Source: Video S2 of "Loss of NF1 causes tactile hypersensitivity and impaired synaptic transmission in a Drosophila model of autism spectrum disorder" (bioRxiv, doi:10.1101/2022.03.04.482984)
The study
The authors use Drosophila lacking NF1, the fly counterpart of the human neurofibromatosis type 1 gene, as a model for autism spectrum disorder. They test how larvae respond to touch and record synaptic transmission at the larval neuromuscular junction.

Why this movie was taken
It is an example of the touch assay in an NF1P1 larva (deletion removing nearly all of NF1, no NF1 expression); Video S1 is the matching example for the isogenic control line, K33. A wall-climbing third-instar larva is placed in a 35 mm Sylgard dish with 2 ml of water. A steel insect pin (0.1 mm diameter, cut to about 2 mm), held horizontally in forceps, is pressed briefly and firmly on the posterior end. In the assay, behaviour is scored for 10 s after the press. Single view of the whole animal, no fluorescent marker; colours are only illumination. No clock or scale bar is visible in the supplied frames, and frame interval is not stated.

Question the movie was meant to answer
What does an NF1P1 larva do before, during and after a brief press on its posterior end?

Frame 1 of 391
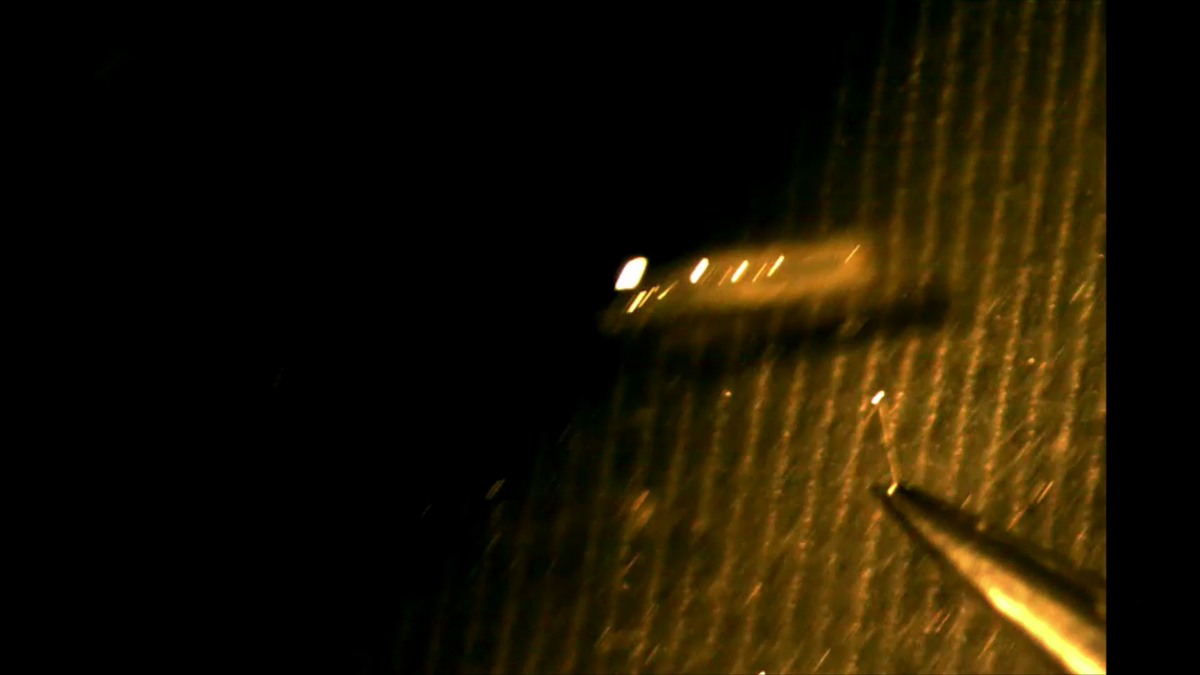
The system is a whole third-instar *Drosophila* larva carrying the NF1P1 deletion, so it makes no NF1. In larvae generally, mechanosensory neurons tile the body wall beneath the cuticle: chordotonal and class III dendritic arborization neurons respond to gentle touch, class IV neurons to harsh force. Their axons enter the ventral nerve cord, where interneurons drive motor neurons that release glutamate onto segmental body-wall muscles. Contraction waves passing from tail to head push the animal forward. A press at the posterior end typically speeds up forward crawling, whereas strong force on mid-abdominal segments can trigger rolling. NF1 is known to restrain Ras signalling and to influence cAMP signalling, so its loss could alter sensory, central or motor steps; behaviour alone will not separate these. The test is what this animal does when its tail is pressed.

For now the larva is unstimulated: the pin, held in forceps, is clear of its body. The body is extended and nearly straight, with no curling or C-shaped bend, so no defensive posture is evident. A single frame cannot show whether it is crawling or resting, and I cannot securely tell head from tail, because neither mouth hooks nor posterior spiracles are resolved here.

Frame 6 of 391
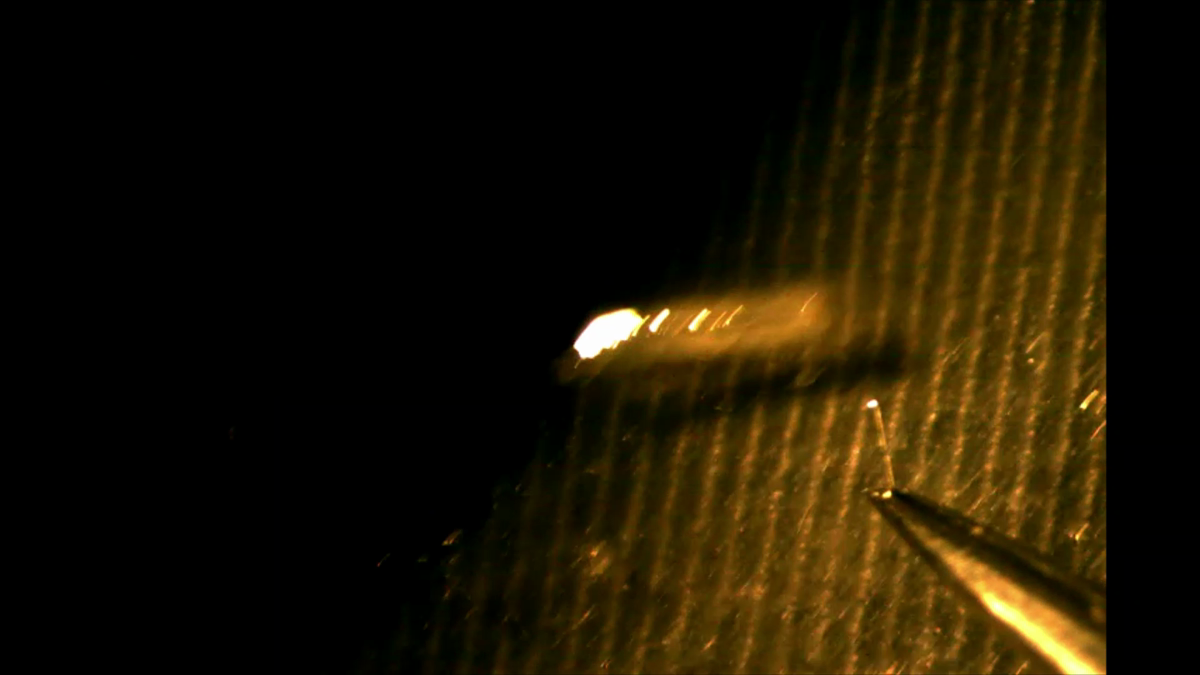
The larva is still unstimulated and shows no clear crawling of its own. It is displaced, but the marks on the dish floor move by about the same amount in the same direction, so the dish is probably being slid and is carrying the animal with it. Active crawling would take the larva past those marks, driven by waves of segmental muscle shortening from tail to head. Here it keeps its place among them, the lit part of its body barely changes length, and no such wave or head sweep can be made out. One end of the animal lies in darkness, so its full length cannot be judged yet. The strong glare on the lit part follows the move under the lamp and need not mean contraction.

The pin is now closer to the other end but has not touched it, so that end is probably the tail, the intended target. The body-wall touch neurons have had no direct contact yet. Such a short interval says little about whether losing NF1 alters baseline crawling.

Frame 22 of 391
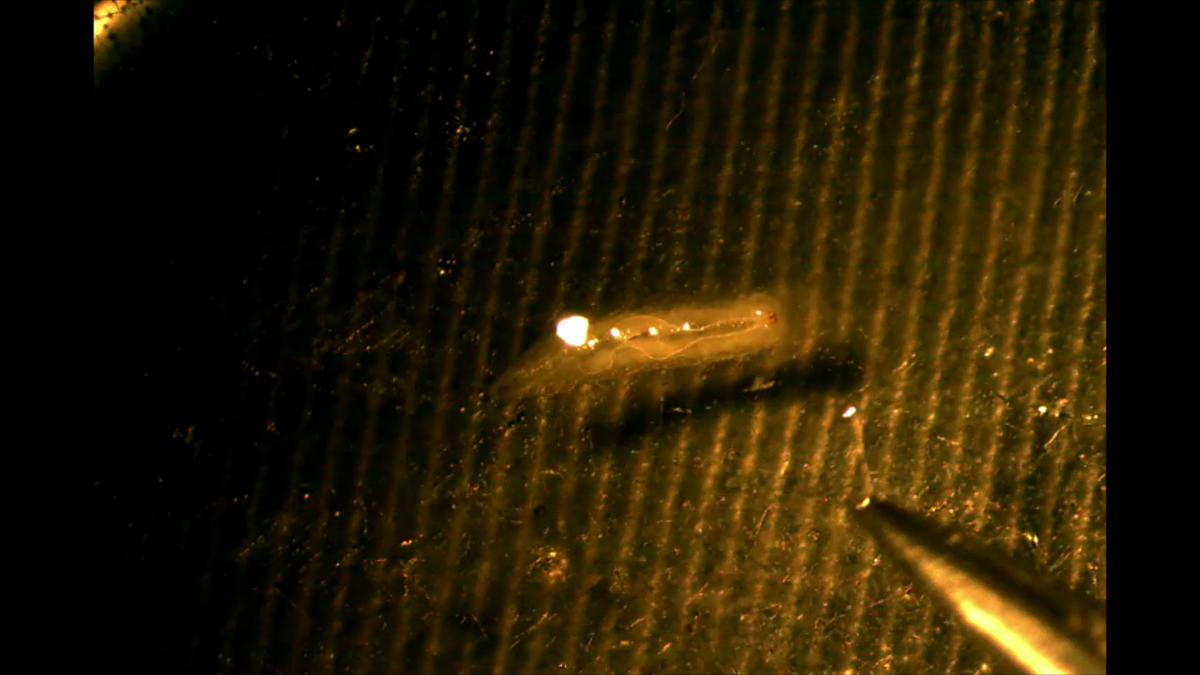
The larva is still waiting, untouched, and its body axis can now be read. The tapered end is probably the head; the blunt end nearest the pin carries a pair of small dark spots that fit the posterior spiracles, the openings of the airway system. Two fine wavy lines along the trunk are probably the main dorsal tracheae, which carry air from those spiracles to muscle and nervous system. Seeing both at once means the animal is lying back upward, which gives a reference for any later turning of the body. The position of the spiracles supports the earlier guess that the pin is aimed at the tail.

Better lighting has revealed a front that was in darkness, so the body looks longer without having stretched. Head and tail keep their places relative to the dish marks once both are visible, with no clear peristaltic wave, so the larva shows no crawling. The pin remains clear of the body wall, so nothing here is a touch response or an effect of losing NF1.

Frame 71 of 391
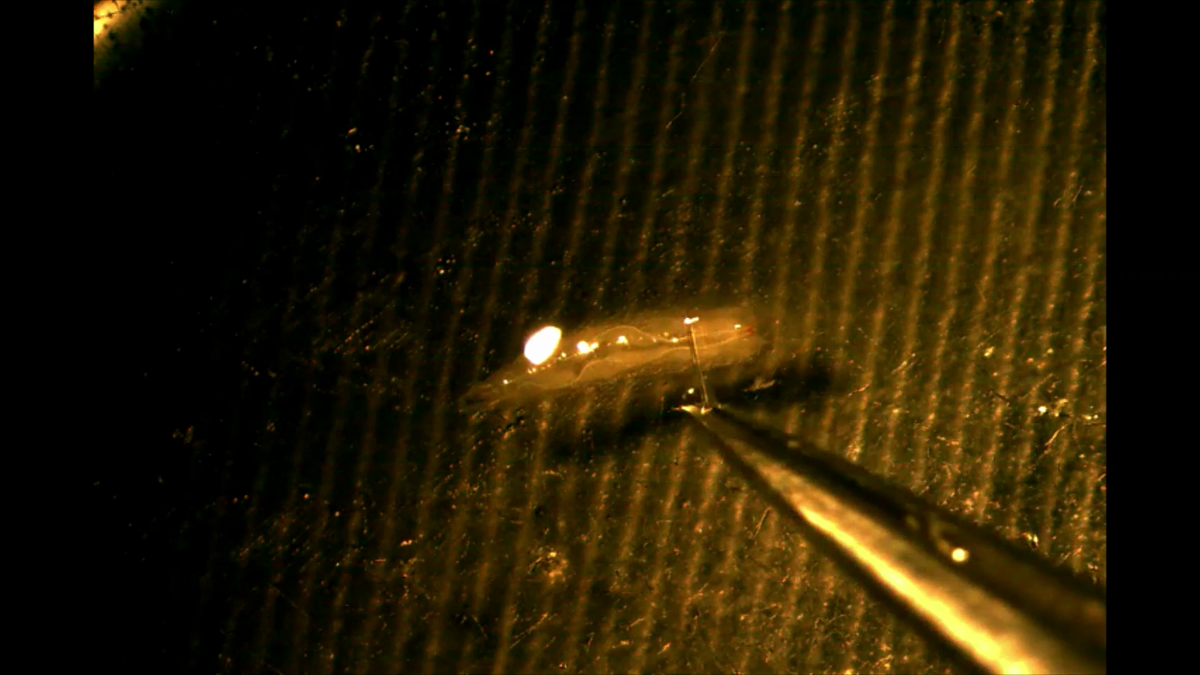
The larva has begun a slow, probably spontaneous, forward advance. Its head end stretches forward first, while the pin is still short of the tail; the posterior spiracles hold their place, then follow. Both ends finish further headward against stationary dish marks, by roughly a tenth of body length, so the animal itself has moved. This order fits a crawling step in which anterior segments lengthen and the rear is then drawn up by segmental muscle shortening, though I cannot follow a contraction wave through the trunk. It shows that this NF1-null larva can move without a press.

The pin now crosses the body just ahead of the spiracles, but I see no clear dent in the body wall, so it may be hovering or touching lightly. The tail moves while the pin is over it, so light contact or a small push could contribute. No curling, rolling or fast escape follows; the firm press is not yet evident.

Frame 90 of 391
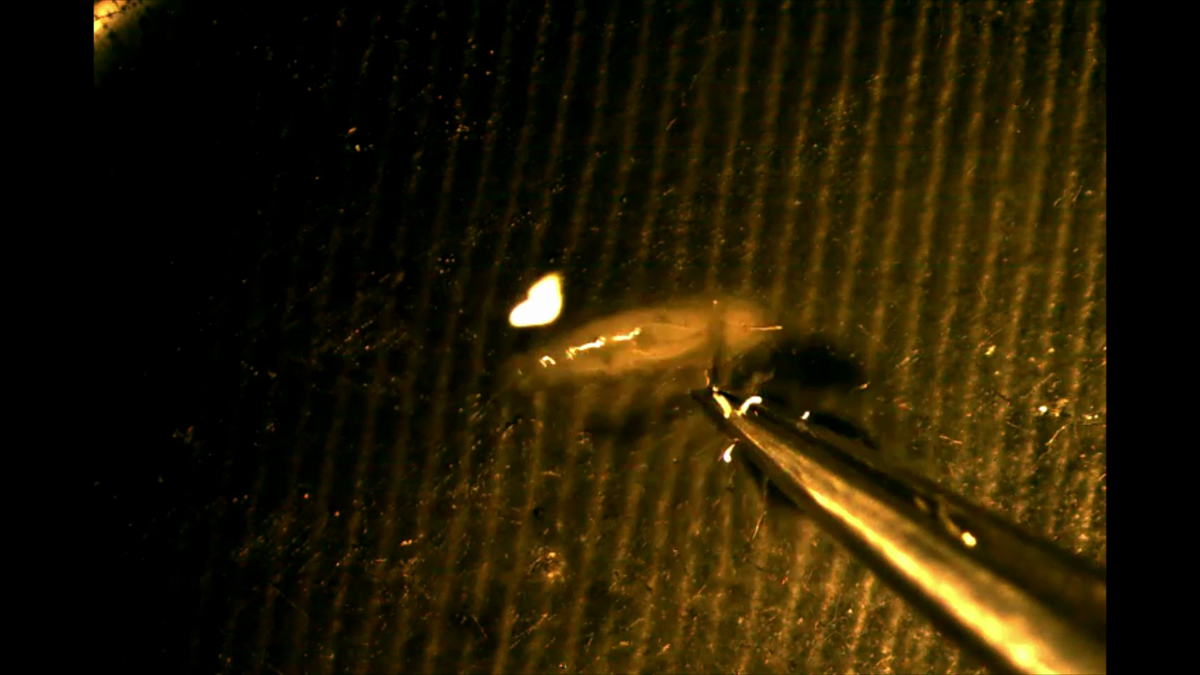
The larva is now being pressed, and it responds by shortening while its tail stays put. The pin has sunk onto the rear segments just ahead of the spiracles and lies across them as a dark band, with a slight waist and the tail rounded behind it. The head end then draws back toward the pinned tail in small steps, leaving the animal roughly a tenth shorter and apparently plumper. In a fluid-filled body, contraction of longitudinal muscles in the front segments would do this. The trigger is probably body-wall touch neurons exciting motor neurons through the nerve cord, though squeezed body fluid, a crawling cycle or refraction at the disturbed water surface could contribute.

The larva shows no rolling, tight curl or forward escape so far, and the pin may be holding it. Just before the press the pin had a mirror image, probably in the water surface, so the light contact I suggested earlier is unlikely.

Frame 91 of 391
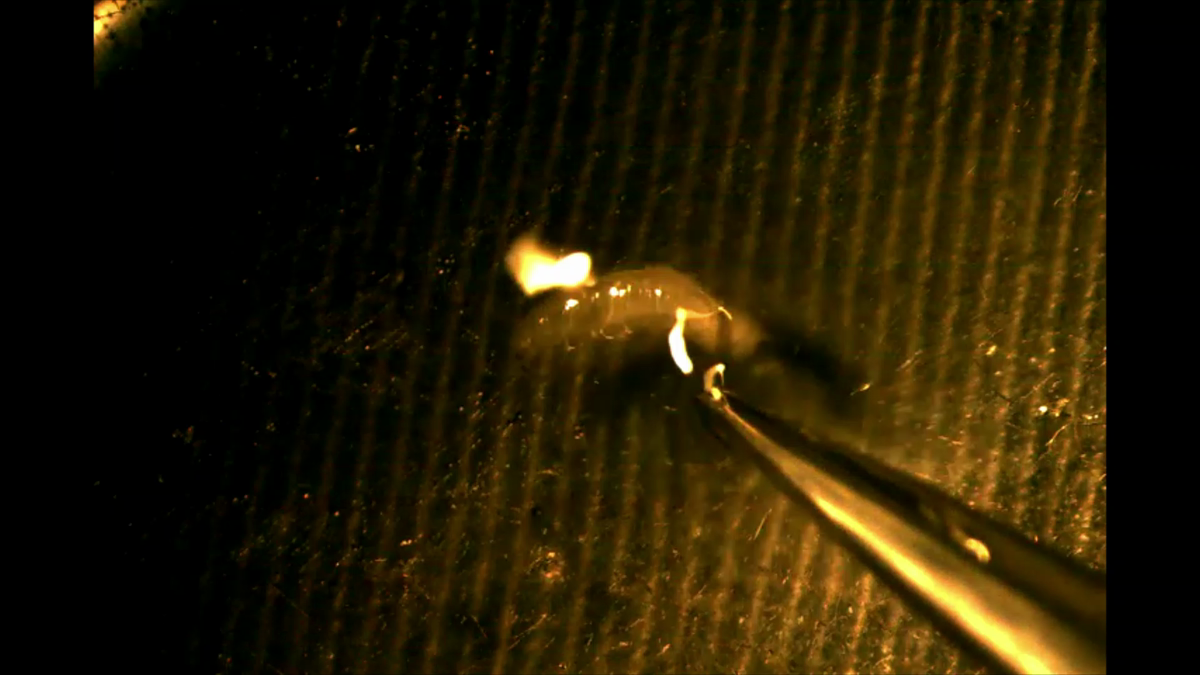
The larva, still held at the tail, abruptly bends into a shallow arch. The pin remains a dark band across the rear segments and the dish marks have not moved, yet the trunk shifts sideways, away from the forceps, between one captured picture and the next (each picture is held for two or three frames here). The bend is strongest just ahead of the pressed segments, and the body is no longer than before.

Stronger longitudinal muscle contraction on the concave side, facing the forceps, could produce this bend, probably driven by touch or nociceptive neurons through the nerve cord. In other larvae, strong noxious force evokes a C-shaped bend followed by rolling (PMC5869015). Here the curve is still modest and I see no roll, although new glints along the segments leave slight rotation possible.

The pin could also be buckling the body passively, and the bright water film has changed shape, so refraction probably exaggerates the kink by the tail. Only persistence or further movement would identify an active response.

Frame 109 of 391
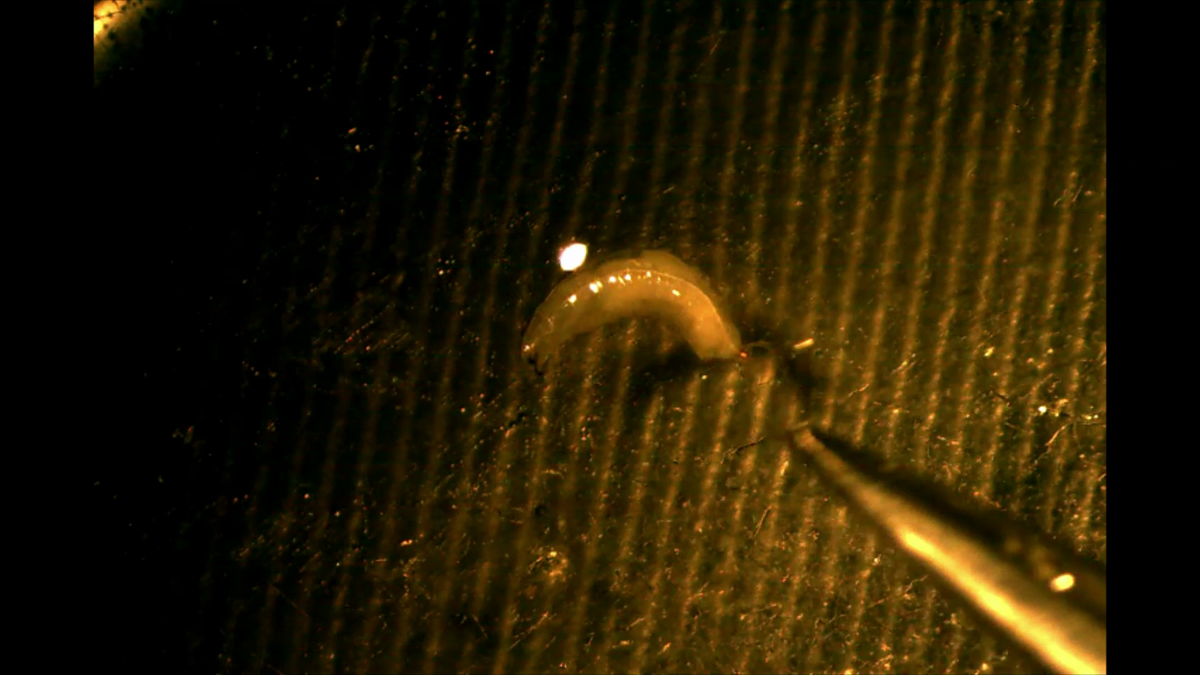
The larva holds a C-shaped bend after the press is released and has also begun to turn about its long axis, so this is an active escape response and not simple buckling by the pin. The pin slides back off the rear segments and clears the tail while the curve deepens and spreads through the trunk. Before the bend the animal lay back upward with both dorsal tracheae in view; now one trachea runs along the convex flank and the spiracles sit at the convex corner of the tail. The back has therefore rolled by roughly a quarter turn toward the convex side. The shape and this new orientation then barely change as the pin lifts away.

Muscles in the inner curve are probably kept contracted by motor neurons whose firing outlasts the touch, through lingering sensory discharge or persistent activity in nerve cord circuits. In larvae driven to roll by their nociceptors, the muscles are most active in the inner curve of the C and activity passes around the body from one muscle group to the next (PMC13615696); a bend combined with a turn fits the start of that pattern.

The matching K33 example larva also shortens under the pin but straightens once it is released, without curling into a C. These are single animals, so the contrast is only suggestive.

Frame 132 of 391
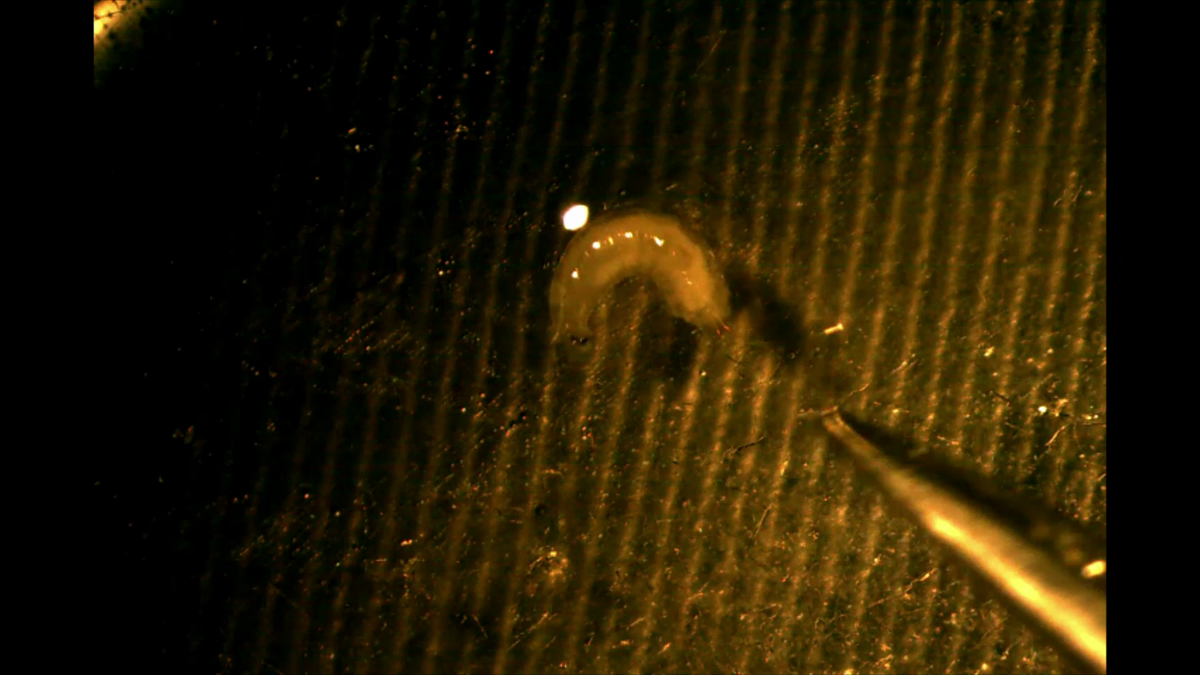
The larva is curling tighter and rolling further after the press has ended, so its motor response is growing rather than just being held. The pin stays clear of the tail throughout. The tracheae disappear from the upper face, the spiracles come to project from beneath the tail tip as two short prongs, and the dark mouthparts turn up into view at the head. The belly now faces up, about half a turn from where the animal began. Meanwhile head and tail draw toward each other by about a third of their separation, and the arch of the trunk moves away from the forceps against stationary dish marks, convex side leading.

Because the body turns inside its own C, no single set of muscles can be holding the bend: the contraction has probably passed from muscles leaving the inner curve to those entering it. Nerve cord circuits that prolong or renew motor neuron firing in a circling order would do this, as in nociceptor-driven rolling (PMC13615696). This deepening and turning makes adhesion to the water film an unlikely explanation of the shape, although surface tension could still assist.

No escape crawl is seen.

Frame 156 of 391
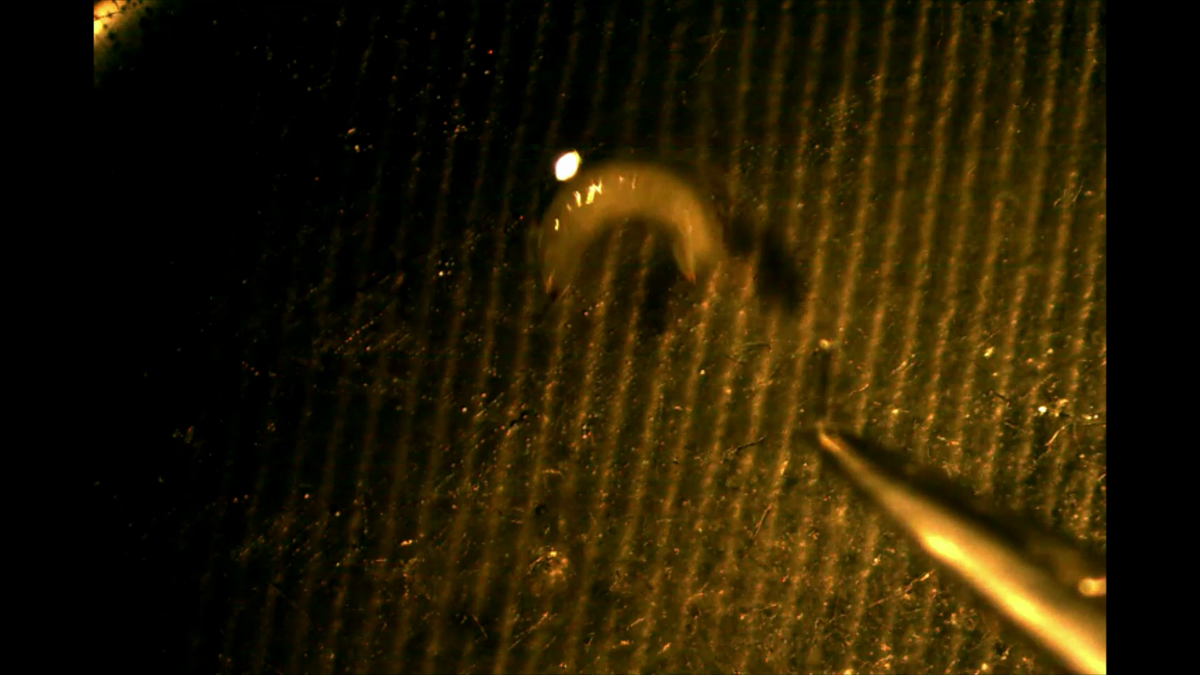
The larva is rolling sideways while still C-shaped, the stereotyped escape movement. With the pin clear of the body, head, tail and arch all shift away from the forceps past stationary dish marks by most of a body width, convex side leading. During this travel the spiracles move from beneath the tail tip to its concave side, so the animal has completed about three quarters of a turn, always in the same direction. The movement starts slowly and then comes in spurts. The C opens slightly and closes again, with the head-tail gap ending about where it began.

Muscles entering the inner curve are probably contracting in turn as the body rotates through it, under continuing nerve cord drive; muscle activity itself is not reported here. Rolling over with the convex side in front would carry the animal in the direction seen. The larva is blurred against a sharp floor, so it may be partly lifted, and stirred water could add to its travel, but a drift would not account for such an orderly turning of the body. No forward escape crawl is seen.

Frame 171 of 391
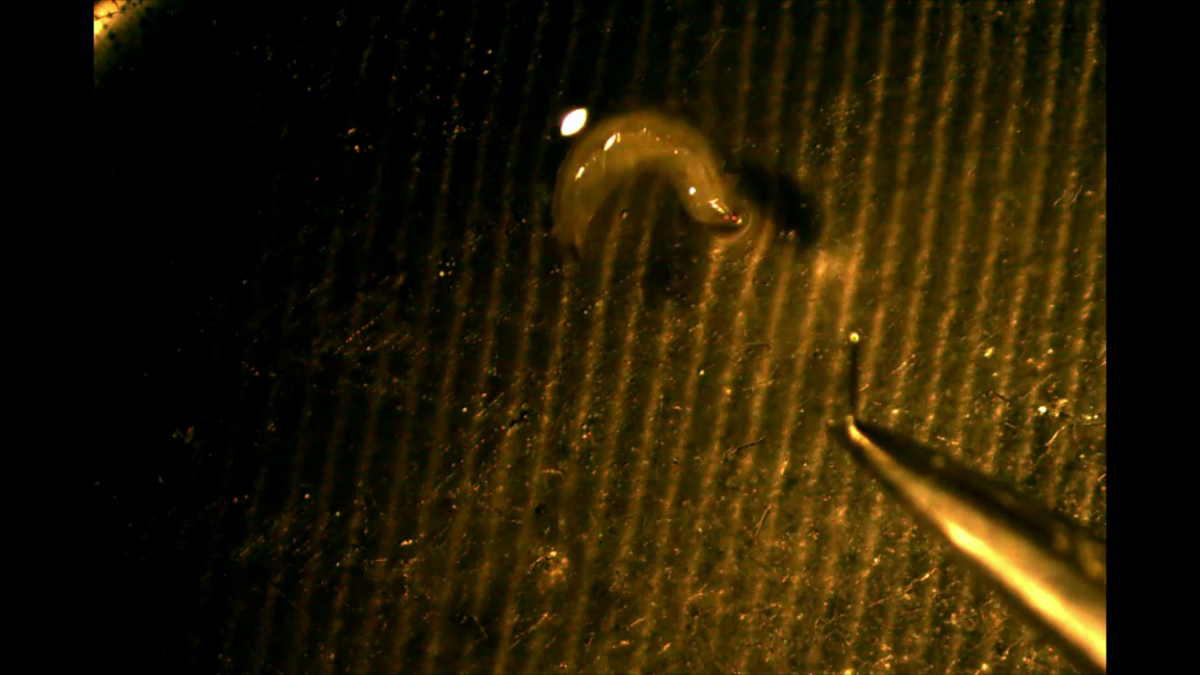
The larva completes its first full roll, and as its back comes up again the rear half of the C swings open. Both tracheae appear leading to the spiracles on the concave side of the tail; the spiracles then sweep over the top until they face up once more. The back is therefore where it was before the press, after one 360-degree turn about the long axis. The arch shifts about three quarters of a body width further from the forceps over the same interval, convex side leading.

The rear first tucks slightly further inward, then swings outward in a quick sweep, leaving a shallow S in the body while the front half stays bent. Inner-curve muscles of the rear segments are probably relaxing while those on the opposite flank contract, so motor neurons along the nerve cord are not driving both ends alike. Rings of distorted light around the tail tip suggest the spiracles are meeting the water surface just as they come up, so surface tension could instead be pulling the tail outward.

Drift may still add to the travel. In this group's later use of the assay, a larva counted as responding only if it made a full 360-degree roll (PMC10198605); by that rule this one has responded.

